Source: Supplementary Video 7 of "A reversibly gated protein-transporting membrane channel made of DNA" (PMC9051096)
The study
The authors build a large channel from DNA origami, a square plate with a central pore and a hinged lid that DNA "key" strands are designed to operate. Cholesterol anchors on the plate are meant to attach it to lipid bilayers. They test binding and cargo passage using giant unilamellar vesicles (GUVs), which are cell-free lipid spheres.

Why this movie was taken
It is a comparison condition in the dye-influx assay. The channel here is the closed-lid version (LGC-C) without cholesterol anchors. POPC GUVs, prepared with sucrose solution inside and glucose solution outside, are mixed with about 20 nM labelled channel and 2 µM Atto633, a membrane-impermeable dye added to the outside solution. Red is Atto633; green is the labelled DNA channel (Cy3 in the dye assays). Single-panel confocal view, 40x objective, 32 °C. The printed clock (hh:mm) runs from 00:00 to 03:00 over 13 frames, about 15 min apart if evenly spaced. A scale bar is drawn, but its length is not stated for this movie.

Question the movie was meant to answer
Over 3 h, where are the dye and the channel signal relative to the GUV edges and interiors, and does either change?

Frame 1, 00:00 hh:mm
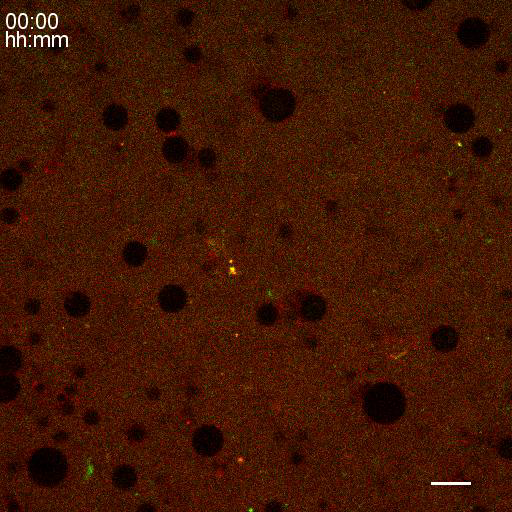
The POPC vesicles are sealed: each bilayer encloses a sucrose lumen and separates it from the glucose solution that carries Atto633 and the origami channel. A charged, water-soluble dye like this crosses a lipid bilayer extremely slowly, so it should enter only through a pore or a defect. The full design would supply that pore, with cholesterol anchors holding the DNA plate on the membrane while the central channel spans it. Here the anchors are missing and the lid is closed, so the highly charged DNA has little reason to insert into a neutral membrane. The movie therefore tests whether dye leaks in, or channels stick, without anchoring.

At the start, the larger vesicles exclude both labels: their lumens are dark against the diffuse Atto633 and Cy3 outside, so their membranes are intact to the dye. No vesicle carries a continuous Cy3 rim, which fits channels staying in solution, although a sparse bound layer could be hidden by the bright bath. Scattered Cy3 specks, some also Atto633-positive, are probably origami aggregates or lipid debris that take up dye. The smaller, greyer vesicles probably lie partly outside the optical section, so their intermediate signal is not evidence of filling. Sucrose-loaded vesicles are denser than the glucose medium and normally settle, which should help keep them in view.

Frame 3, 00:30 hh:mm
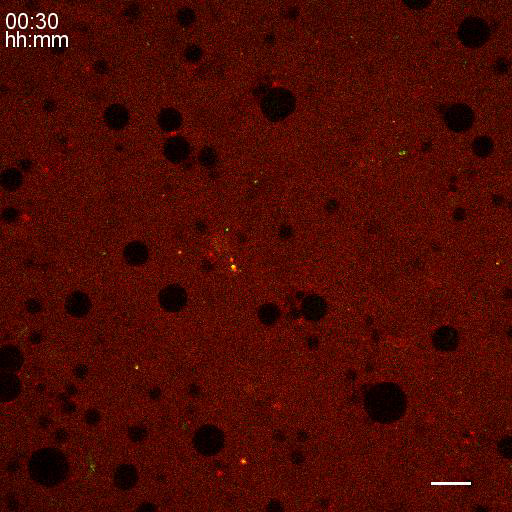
The bilayers are still holding the dye out after 30 minutes. Every larger vesicle keeps a dark lumen and its round outline, so neither a slow leak nor membrane rupture is detectable. This contrast holds even though Atto633 outside looks brighter than at the start. The bath dipped at 00:15 before rising, so the change more likely reflects focus or detection than added dye.

The diffuse Cy3 signal, by contrast, nearly halves by 00:15 and has fallen further by 00:30. No Cy3 rim appears as it fades, so the vesicles are not visibly collecting the missing channels. Origami may be adsorbing to the chamber or aggregating, or Cy3 may be bleaching; this movie cannot separate these. A few specks come and go while the central cluster stays, as expected for a mix of drifting and settled aggregates.

The vesicles barely move, consistent with having settled. Most small ones now look darker and sharper than at the start, which supports partial sectioning, not dye filling, as the cause of their earlier greyness.

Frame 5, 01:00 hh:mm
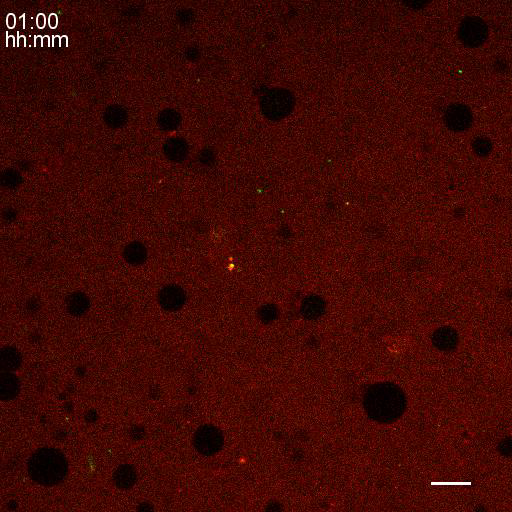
The larger vesicles remain sealed at one hour, with dark lumens, round outlines and unchanged positions, and no Cy3 rim has formed. Even the pair pressed together at the edge of the field stays as two compartments, with no sign of fusion. Diffuse Cy3 slips lower still, again without visible transfer to the membranes.

Most small vesicles fade into the bath, and they do so by 00:45, while the bath is still as bright as at 00:30; the bath itself dims only at 01:00. Dye filling is worth considering, because a small vesicle has more membrane per unit volume and would equilibrate sooner through the same leak. However, many Atto633-positive deposits dim or vanish over the same half hour, and several medium vesicles show cross-sections a few per cent narrower while the largest does not shrink. A focal plane rising slightly above the chamber floor would explain these changes together: it would pass above the centres of the smaller settled vesicles while still cutting the largest near its widest part. That is the likelier reading, though one plane cannot exclude leakage in individual small vesicles. The later bath dimming needs a separate explanation, probably in illumination or detection.

Isolated Cy3 specks change position or turn over between frames without collecting on membranes, as expected for origami aggregates diffusing freely without cholesterol anchors.

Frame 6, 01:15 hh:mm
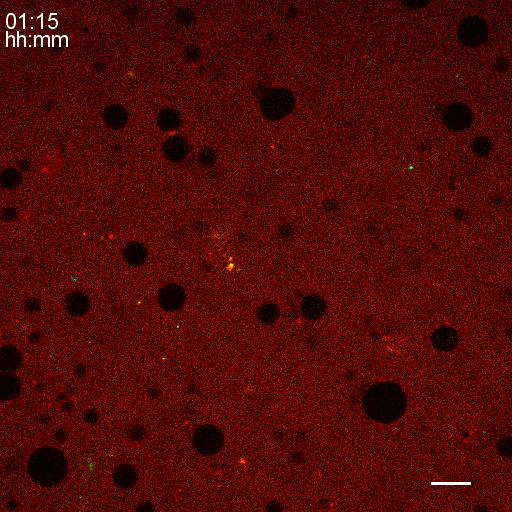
About half of the small vesicles that had faded by 01:00 darken again, although as a group they stay paler than at 00:30. This partial recovery argues that those vesicles had not filled with dye. Once Atto633 had equilibrated across a leaky bilayer, the lumen could not empty again while the bath stayed loaded, so a reversible loss of contrast points to sectioning. Several Atto633-positive deposits also brighten or reappear. All this fits a focal plane moving part of the way back toward the chamber floor, and it strengthens the focus explanation for the vesicles that returned. The bath rebounds by about a quarter, more likely a change in illumination or detection than in dye.

The larger vesicles still exclude Atto633 and keep their size and place. A dye-rich deposit, probably lipid debris, persists between two neighbouring vesicles without dye spreading into either lumen.

The Cy3 specks are again in mostly new places, with no rim on any membrane. Channels without cholesterol anchors are therefore still not visibly accumulating on the POPC bilayers, although sparse binding would escape detection.

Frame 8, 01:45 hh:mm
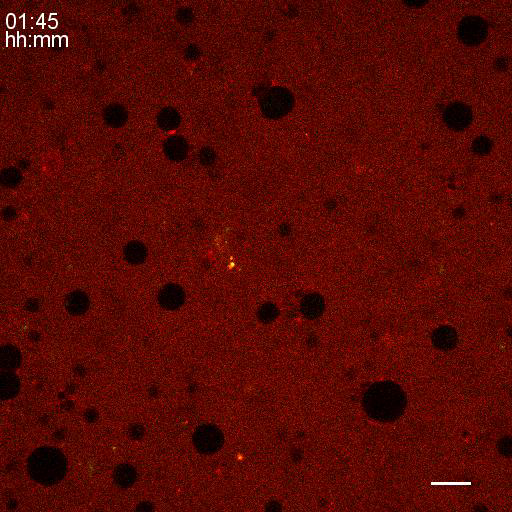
The POPC bilayers still behave as closed barriers at 1 h 45 min. The larger vesicles keep lumens as dark as before, so any Atto633 entry through their membranes is too slow to register on this timescale. The small vesicles as a group keep their contrast from 01:15 to 01:45. They should reveal a uniform leak soonest, so this further weakens the idea that the earlier fading was dye filling.

A short Atto633-rich patch lies against the outer membrane of an upper vesicle, as it did at 00:30. It is probably dye-binding lipid debris touching the surface, since the lumen behind it stays dark. Fainter brightening beside other membranes, including the largest vesicle's, is no stronger than the bath's own unevenness.

Bright isolated Cy3 specks become scarcer, and the brightest one is gone by 01:30 without any vesicle gaining a rim. It probably drifted out of the section. A diffuse Cy3 deposit near the lower vesicles stays in place but dims, as a settled aggregate might through bleaching or defocus. Unanchored channels still show no visible membrane accumulation.

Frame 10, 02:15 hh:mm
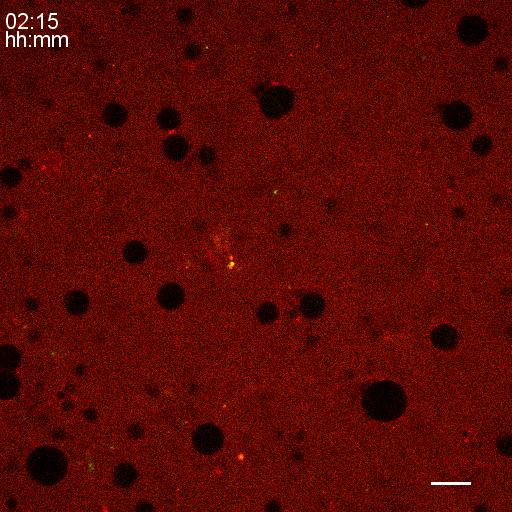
The POPC vesicles still hold the Atto633 gradient at 2 h 15 min, with no convincing filling of the larger lumens. Two medium vesicles read slightly brighter inside at 02:15, one of them beside a knot of small vesicles, but the change is too small in a single frame to call a leak.

The larger vesicles also keep their diameters. Water crosses lipid bilayers far faster than sugars or this dye, so a strong osmotic mismatch would probably have shrunk or burst them by now. The sucrose and glucose solutions therefore seem well balanced, which spares the membranes the tension that could open transient pores.

The Atto633-rich patch on the upper vesicle and the deposit between the close pair both persist, still without dye spreading into the lumens beside them.

A Cy3 speck appears in open solution at 02:00 and is gone from there by 02:15, when others appear elsewhere, still without a membrane rim. The Cy3 deposit near the lower vesicles brightens again, so its earlier dimming was more likely defocus or aggregate movement than bleaching alone.

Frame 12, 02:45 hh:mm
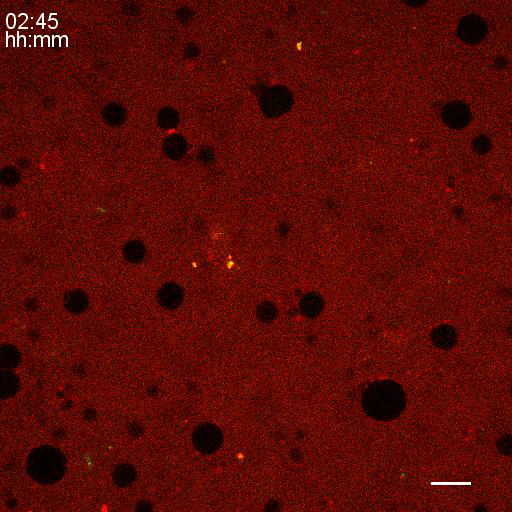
One medium-sized vesicle, beside the knot of small vesicles, is now letting Atto633 in. Its lumen rises from about 0.18 of the bath signal before 02:15 to about 0.27 at 02:30 and 0.29 at 02:45, while its larger neighbour and the other larger vesicles stay dark. Its diameter and edge do not change, so a shift in the optical section is an unlikely cause. The entry is slow and partial, and no Cy3 rim marks this membrane, so a small defect in the bilayer is more likely than an inserted channel; a few undetected channels cannot be excluded. In another GUV study, slow filling over several frames was also read as bilayer leakage (PMC6906287).

Many small vesicles grow paler too, but their contrast has already varied with focus, so their paling is weaker evidence for a leak.

Origami changes mainly away from the membranes. Compact specks positive for both Cy3 and Atto633 appear in open solution at 02:30, and by 02:45 others lie elsewhere, including one near the persistent central cluster. These are probably drifting aggregates. Atto633 may stick to their DNA, or lipid debris may carry both labels; colocalisation alone cannot decide. The dye-rich patch on the upper vesicle and the deposit between the close pair remain.

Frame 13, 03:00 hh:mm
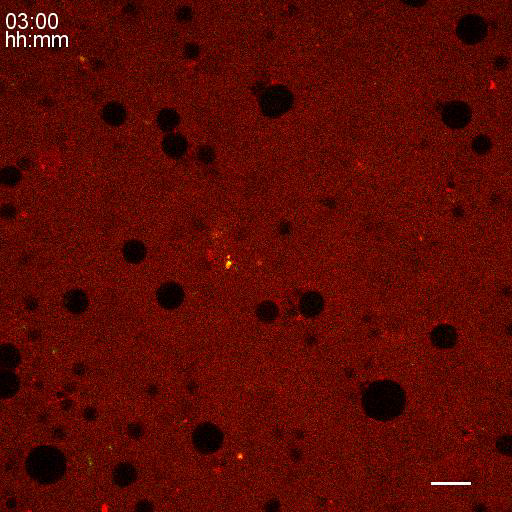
Most POPC bilayers finish the three hours as closed barriers. The exception is the medium-sized vesicle that began taking up dye: its lumen stays paler than its neighbours' but no brighter than at 02:45. It has therefore filled only in small part, as a defect that has slowed or resealed might leave it. Nearly half of the small vesicles darken again, which supports sectioning over dye filling for them.

The close pair moves together. Its gap had been steady, and by 03:00 it has narrowed to less than half its former width. The long-lived dye-rich deposit has left the space between them, with a small bright remnant at one side. It was probably debris that was displaced or drifted out. Both lumens stay dark and can still be told apart, so the approach involved neither visible leakage nor fusion. The patch on the upper vesicle remains.

Two bright dual-label specks leave their places while the central cluster stays, consistent with drifting and settled aggregates.

Unanchored channels therefore give no detectable binding here, and dye entry is limited to one clear, partial case without a Cy3 rim. Because the channels never visibly coat the membrane, this movie cannot show how well the closed lid itself blocks dye.

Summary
A POPC bilayer encloses each vesicle's sucrose lumen and separates it from a glucose bath containing Atto633 and the origami channel. Water-soluble dye and highly charged DNA have little tendency to cross or enter this lipid barrier. In other GUV work, Atto633 likewise stayed out when no channel was added (PMC5036142). The full design would use cholesterol anchors to hold the plate on the membrane so that its pore can span it. Here the anchors are missing and the lid is closed.

From 00:00 to 03:00 nearly all larger vesicles keep dark lumens, round outlines and nearly constant sizes, so their bilayers remain sealed and osmotic balance is probably good. One medium-sized vesicle is an exception: its lumen brightens slowly and partially from about 02:15 to 02:45, then holds. Diffuse Cy3 nearly halves by 00:15 and falls further to about 01:00, but no membrane gains a Cy3 rim. Most small vesicles fade by 00:45 and about half darken again at 01:15, which favours sectioning over dye filling. Compact Cy3 specks, probably origami aggregates, come and go in solution, while a dual-label central cluster persists. At 03:00 one close pair moves together without visible fusion.

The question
Atto633 stays outside nearly all larger vesicles: most lumens are at least as dark against the bath at 03:00 as at 00:00. The exception rises from about 0.18 to 0.29 of the bath signal at constant diameter. Cy3 lies outside, diffusely and in scattered deposits, with no detectable rim. Three vesicles carry a faint Cy3-channel signal inside from the first frame, but it does not grow. The diffuse Cy3 signal falls early; from about 01:15 the remainder follows Atto633 in a fixed proportion, so part of it may be bleed-through.

In the companion movie of the same closed channel with cholesterol (Supplementary Video 4), Cy3 rims strengthen over 3 h while the larger lumens generally stay dark, so anchoring is visible by this approach. The present movie answers clearly for the larger vesicles and only partly for small ones, whose contrast depends on focus. Sparse binding or very slow influx could still be missed. Without anchoring, it cannot test how tightly the lid closes.

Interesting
1. One medium-sized vesicle takes up some dye late, without a Cy3 rim, while its neighbour stays dark. A transient bilayer defect is likelier than a channel; another study treated slow multi-frame filling as bilayer leakage (PMC6906287). Confidence in the lumen rise is high, in the cause low. Channel-free vesicles, shorter intervals, z-stacks and bleaching the lumen to test for recovery would separate a resealed defect from a persistent pore.

2. Diffuse Cy3 falls early without membrane accumulation, whereas the bath stays bright in the cholesterol-bearing companion movie, although imaging settings may differ. Origami may adsorb to the chamber or aggregate, or Cy3 may bleach. Confidence in the drop is high, in the cause low. Imaging the chamber floor, comparing unilluminated fields and assaying recovered origami by gel would separate these.

3. A close pair keeps a steady gap until 02:45, then closes more than half of it as the dye-rich deposit leaves the space between. Debris may have acted as a spacer, or both changes may reflect drift. Confidence in the change is high, in the cause low. Frequent z-stacks with a membrane dye would show whether debris leaves before the membranes approach.

